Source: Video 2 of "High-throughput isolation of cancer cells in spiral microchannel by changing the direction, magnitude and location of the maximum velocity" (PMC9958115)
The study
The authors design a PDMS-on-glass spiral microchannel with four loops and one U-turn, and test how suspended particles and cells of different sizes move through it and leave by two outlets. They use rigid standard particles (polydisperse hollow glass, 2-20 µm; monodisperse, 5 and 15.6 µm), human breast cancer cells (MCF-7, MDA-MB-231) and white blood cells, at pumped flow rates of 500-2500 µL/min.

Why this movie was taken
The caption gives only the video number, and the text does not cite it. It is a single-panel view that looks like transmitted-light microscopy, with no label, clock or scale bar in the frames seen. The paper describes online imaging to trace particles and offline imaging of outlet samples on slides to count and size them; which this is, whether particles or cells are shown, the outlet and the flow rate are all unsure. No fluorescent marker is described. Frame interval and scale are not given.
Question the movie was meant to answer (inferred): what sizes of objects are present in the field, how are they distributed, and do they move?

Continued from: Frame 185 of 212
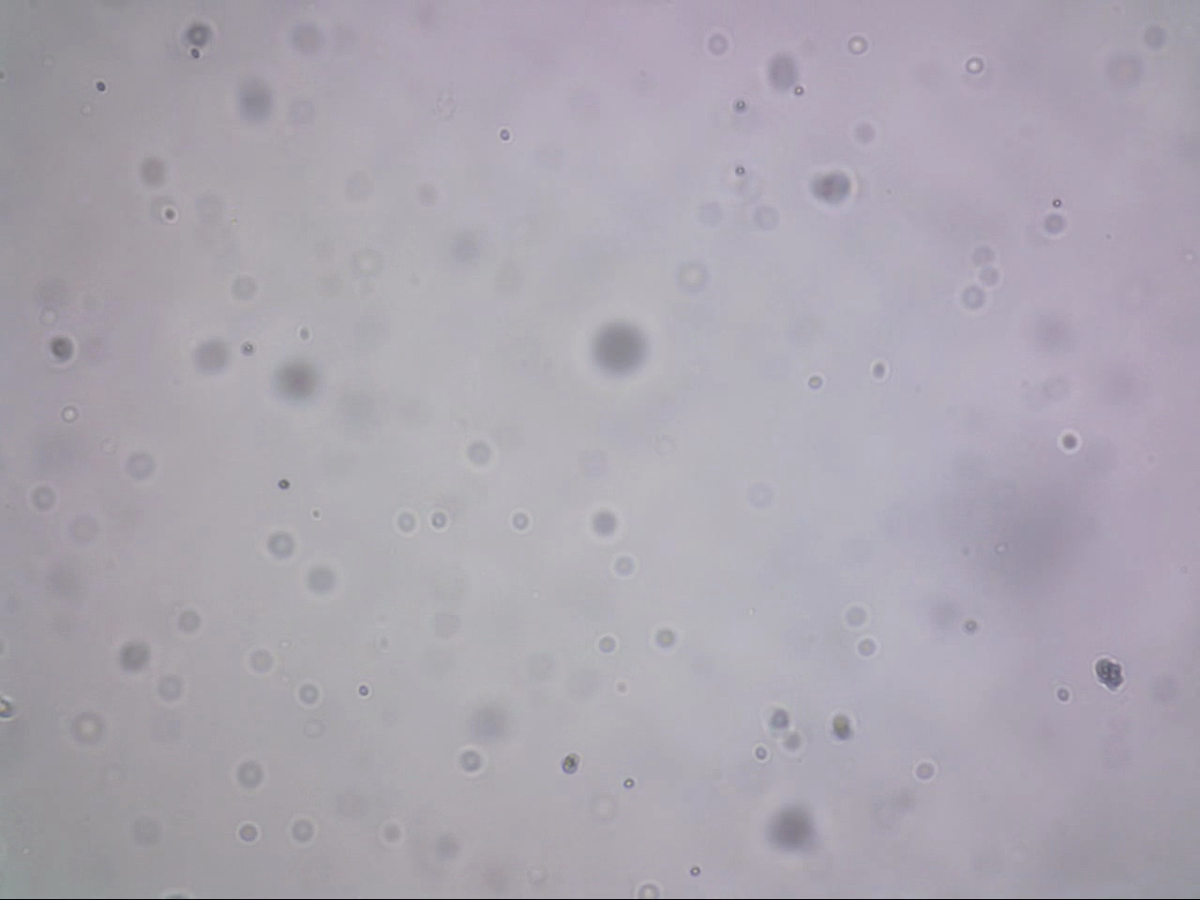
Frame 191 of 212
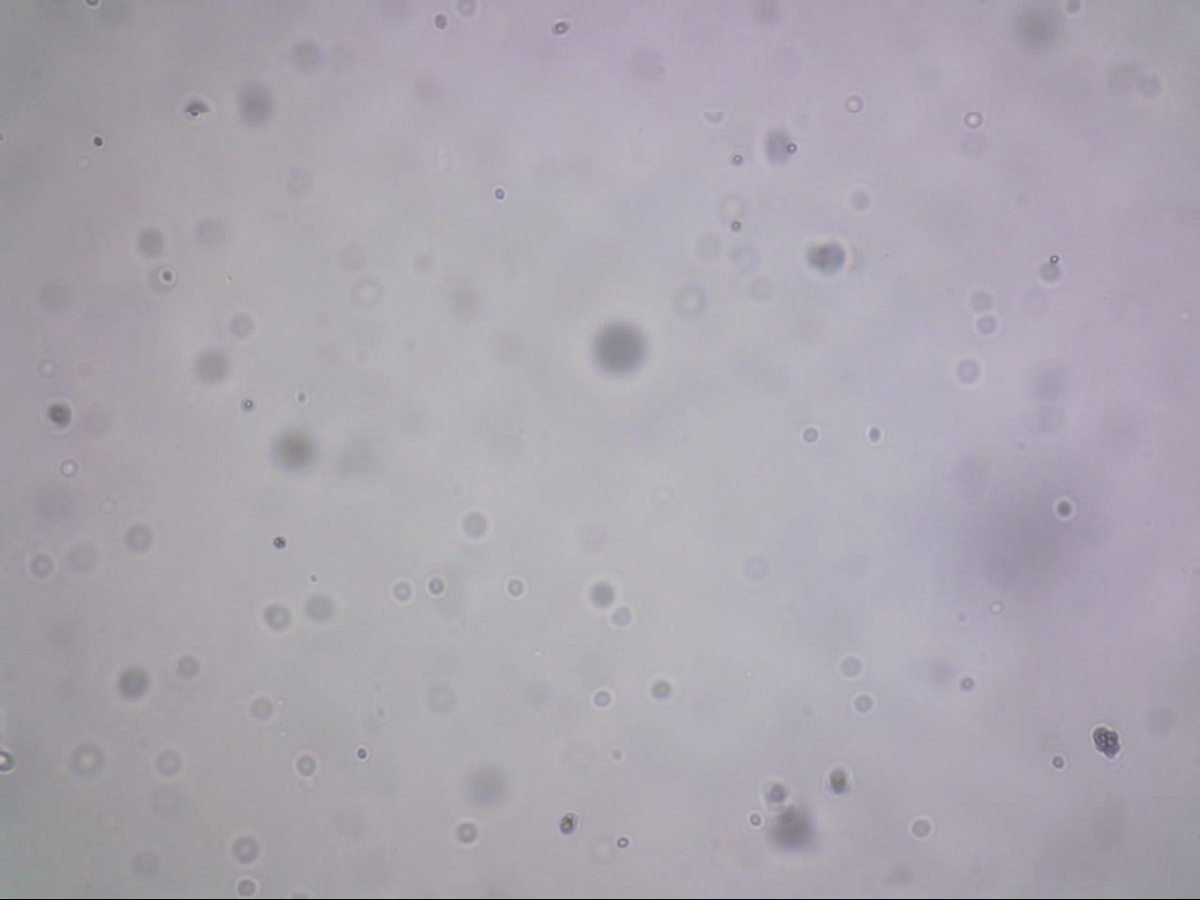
The liquid still carries the suspension at an even pace, and its layered speeds are now bringing bodies together that look like single structures. Upstream, the large blurred oval that entered last catches a sharp single, which now lies over its edge like an eccentric nucleus; the oval travelled about a quarter farther, so they are probably at different depths. A dark ring similarly overruns its small companion, giving a cap-shaped composite, and a dark body reaches the fixed lower blur, which gains an apparent bud but does not move.

On the left, a ring passes a soft body of similar apparent width, covering about two and a half times its distance without pulling it along. By contrast, the grainy aggregate, now near the downstream right, travels as far as the tiny single beside it and stays intact, so shared depth probably matters more than size. It shows ten or more rounded subunits, each about as wide as the smallest free singles, as if it were built from bodies like them. More singles, a small elongated body and a large blurred one arrive from upstream, and sizes remain mixed.

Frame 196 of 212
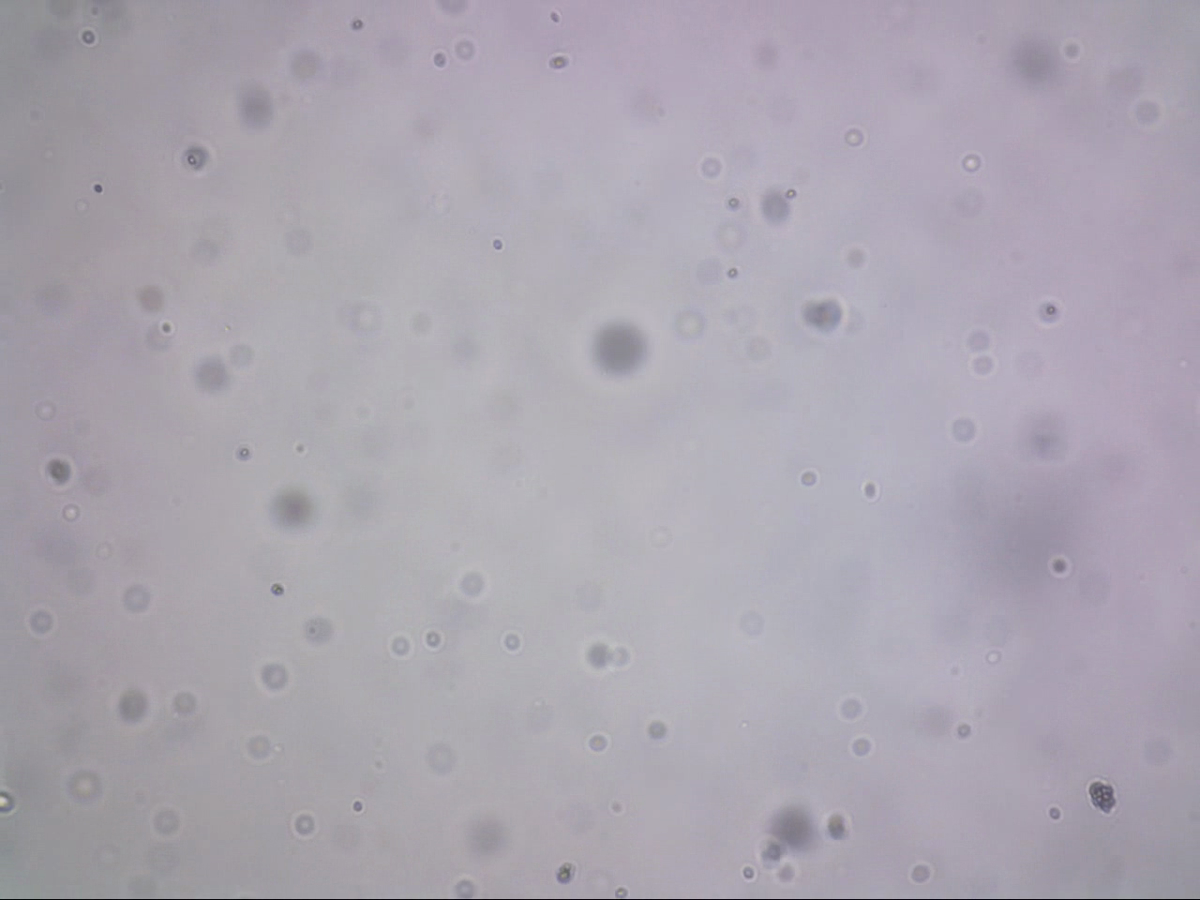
The liquid still carries the suspension one way at an even pace, and differing speeds again make and unmake false cell structures. The large blurred oval slides ahead of the sharp body that sat over its edge, having travelled about a third farther, so that "eccentric nucleus" was another overlap across depths. The opposite happens on the left and far right: a tiny dot moves onto a soft body covering less than half its distance, and a sharp single settles over the centre of a slower ring. Each pair now mimics a nucleated cell.

The body that reached the lower fixed blur crosses to its downstream side without moving it, so that bud was not attached either. In the lower centre, a dark body closes on a slower ring until they look like a doublet, which alone is no evidence of adhesion. The lobed aggregate stays intact and keeps pace with many singles. A short rod and new singles arrive; sizes remain mixed.

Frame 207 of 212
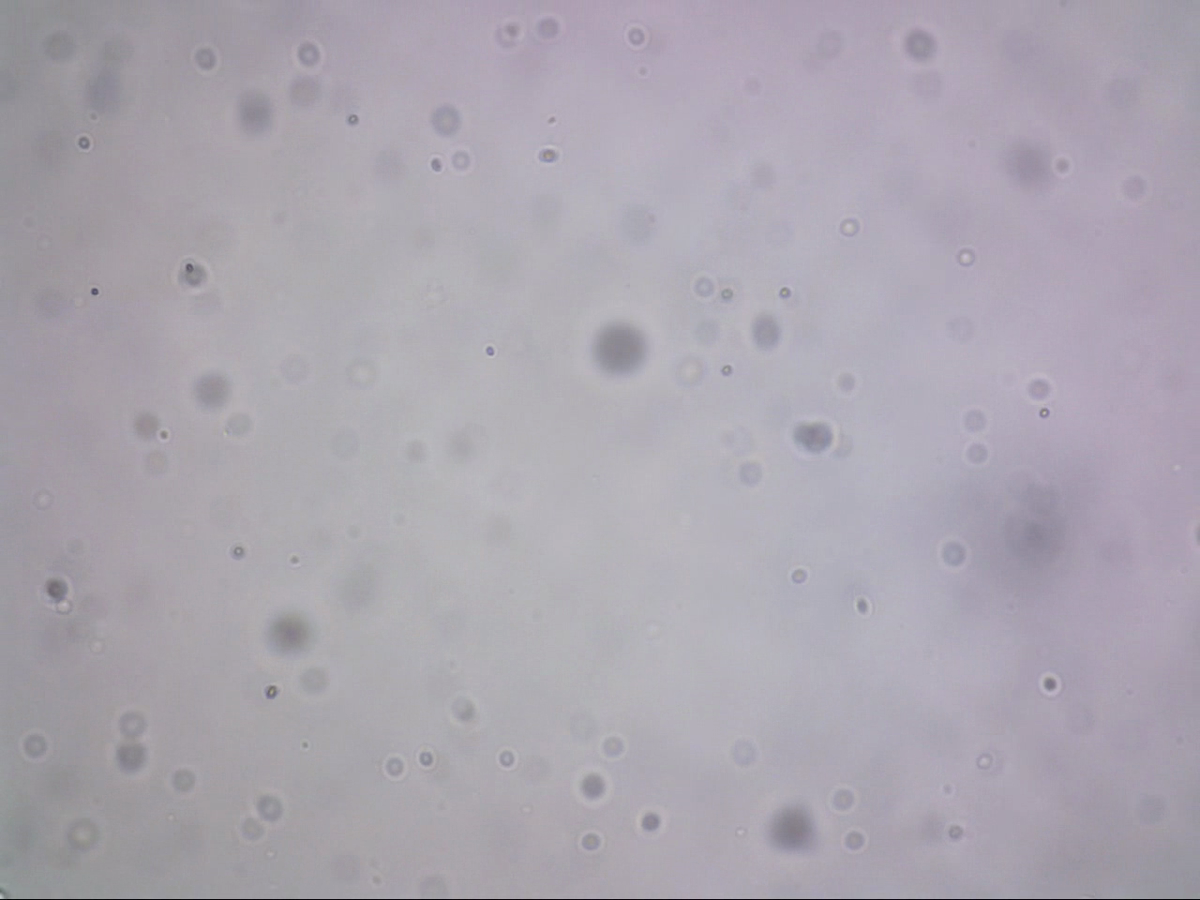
The liquid still carries the suspension one way at an even pace, and shear through its depth undoes most of the structures noted last time. In the lower centre the apparent doublet comes apart, its darker body travelling about 40% farther than its partner, so it was an overlap and not an adherent pair. The tiny dot leaves the soft body on the left, which covers less than half its distance, and the far-right "nucleus" slides off its slower ring. None was a nucleated cell.

New look-alikes form at the lower left, where a ring draws level with a dark blur moving less than half as far, and two other rings close up. A soft body drifts into the broad haze on the right, giving it a darker centre.

The lobed aggregate leaves downstream, intact to its last view, so gentle shear has not visibly broken it. Both central fixed blurs stay put. More single bodies arrive from upstream, and sizes remain mixed.

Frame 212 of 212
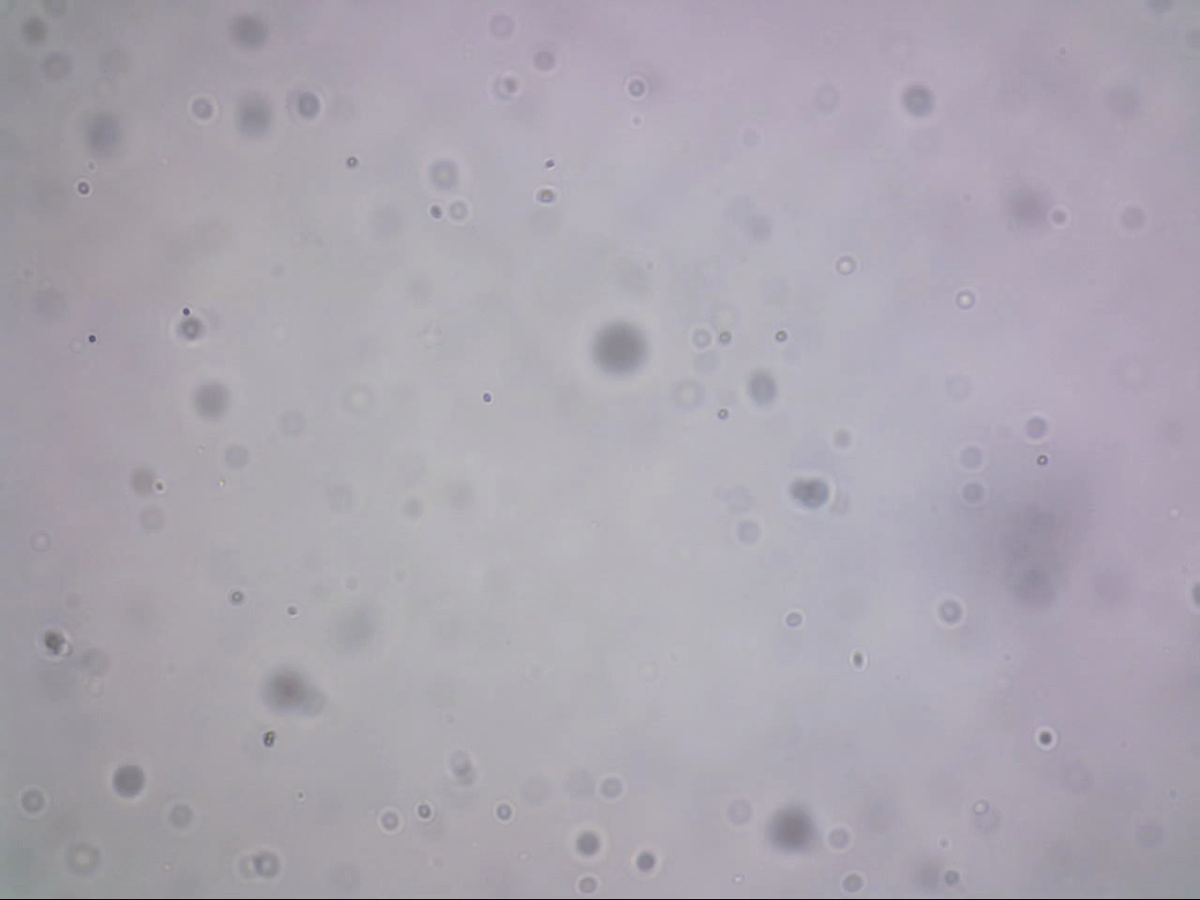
The liquid carries the suspension one way at an even pace to the end, and its shear makes and unmakes one last set of false structures. On the left, a dark dot that sat inside a grainy ring like a nucleus is now outside it, because the ring travels about a quarter farther; it was probably another body at a different depth. At the lower left, a ring covers more than twice the distance of a dark blur and slides over it until the two look like one body, which resembles fusion but fits overlap. A large moving blur also catches a slower soft ring and gains an apparent bud.

The soft body crosses the haze, which remains, and both fixed blurs stay put. A dark two-lobed body moves on intact.

The movie therefore shows passive transport of mixed, scattered bodies, some probably aggregated, without visible size sorting. Bead or cell identity, true diameters and outlet remain unresolved.

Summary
The liquid carries a dilute, mixed suspension passively through the field. In spiral channels, inertial lift and Dean drag can hold larger bodies near the inner wall while smaller ones circulate (PMC8578950), but no sorting is visible here. The scattered bodies and slow drift fit a collected sample on a slide better than fast channel flow, though slow flow in a chamber remains possible.

From frames 1 to 62 the suspension moves one way at a fairly even, slightly rising pace, and a large irregular aggregate crosses the field and leaves intact. The flow then slows by nearly a fifth by about frame 80. Other lobed groups and doublets have entered by frame 89, already assembled. A large grainy oval body appears by frame 116 and another oval by frame 179. Between frames 142 and 144 all the moving bodies run briefly backward together, in rough proportion to their former speeds, while the fixed blurs do not shift, so the liquid itself probably reversed. Forward flow then accelerates until, by about frame 162, it is nearly twice as fast as in the opening frames; it eases by about an eighth toward frame 212. Throughout, neighbours travel at different speeds, probably because shear moves liquid layers at different rates, so overlapping bodies repeatedly separate. A haze and one dark blur stay fixed; a second dark blur creeps slightly until about frame 32, then stops, as if lodged on a surface.

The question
The movie answers partly. Movement is clear: transport follows one general direction, with one short reversal at frames 142–144 and no sign of crawling. Distribution is also fairly clear: large and small bodies stay mixed and scattered, with no size-focused band.

Size is answered only in relative terms. Small singles predominate among the sharp bodies, while a few ovals and aggregates are roughly three to five times wider (frames 1, 143 and 185). Defocus hides many true diameters, and there is no scale. The movie cannot establish whether these are beads or cells, which outlet they came from, or how well the device separates them.

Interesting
First, some large bodies are assemblies of small ones. The grainy oval of frame 116, which could have been one big cell, comes into focus as it travels and by frames 185–200 shows ten or more packed, rounded subunits about as wide as the smallest free singles. It, the first clump and the doublets stay together as they drift, so adhesion is likely; its cause is unknown. The second oval stays blurred and could still be a large cell or a tight aggregate. Clumps could take a different path through the spiral from single cells. Compare inlet and outlet samples with and without gentle dissociation, using nuclear dye, E-cadherin and, with CD45, EpCAM, remembering that EpCAM is low on MDA-MB-231 (PMC3519683).

Second, the brief reversal and faster flow afterward suggest that something outside the sample changed the driving pressure, perhaps handling of the slide, coverslip or tubing; my confidence in the reversal is high and in its cause low. A pressure record and a clock on the movie would test this.

Third, bodies at different depths briefly mimic nucleated cells, buds or doublets, then separate (for example frames 116 and 191–212). I am fairly confident of this. A single still could therefore miscount or mis-size the sample. Focus stacks, or counts from a thinner chamber checked against a Coulter counter, would measure the error.

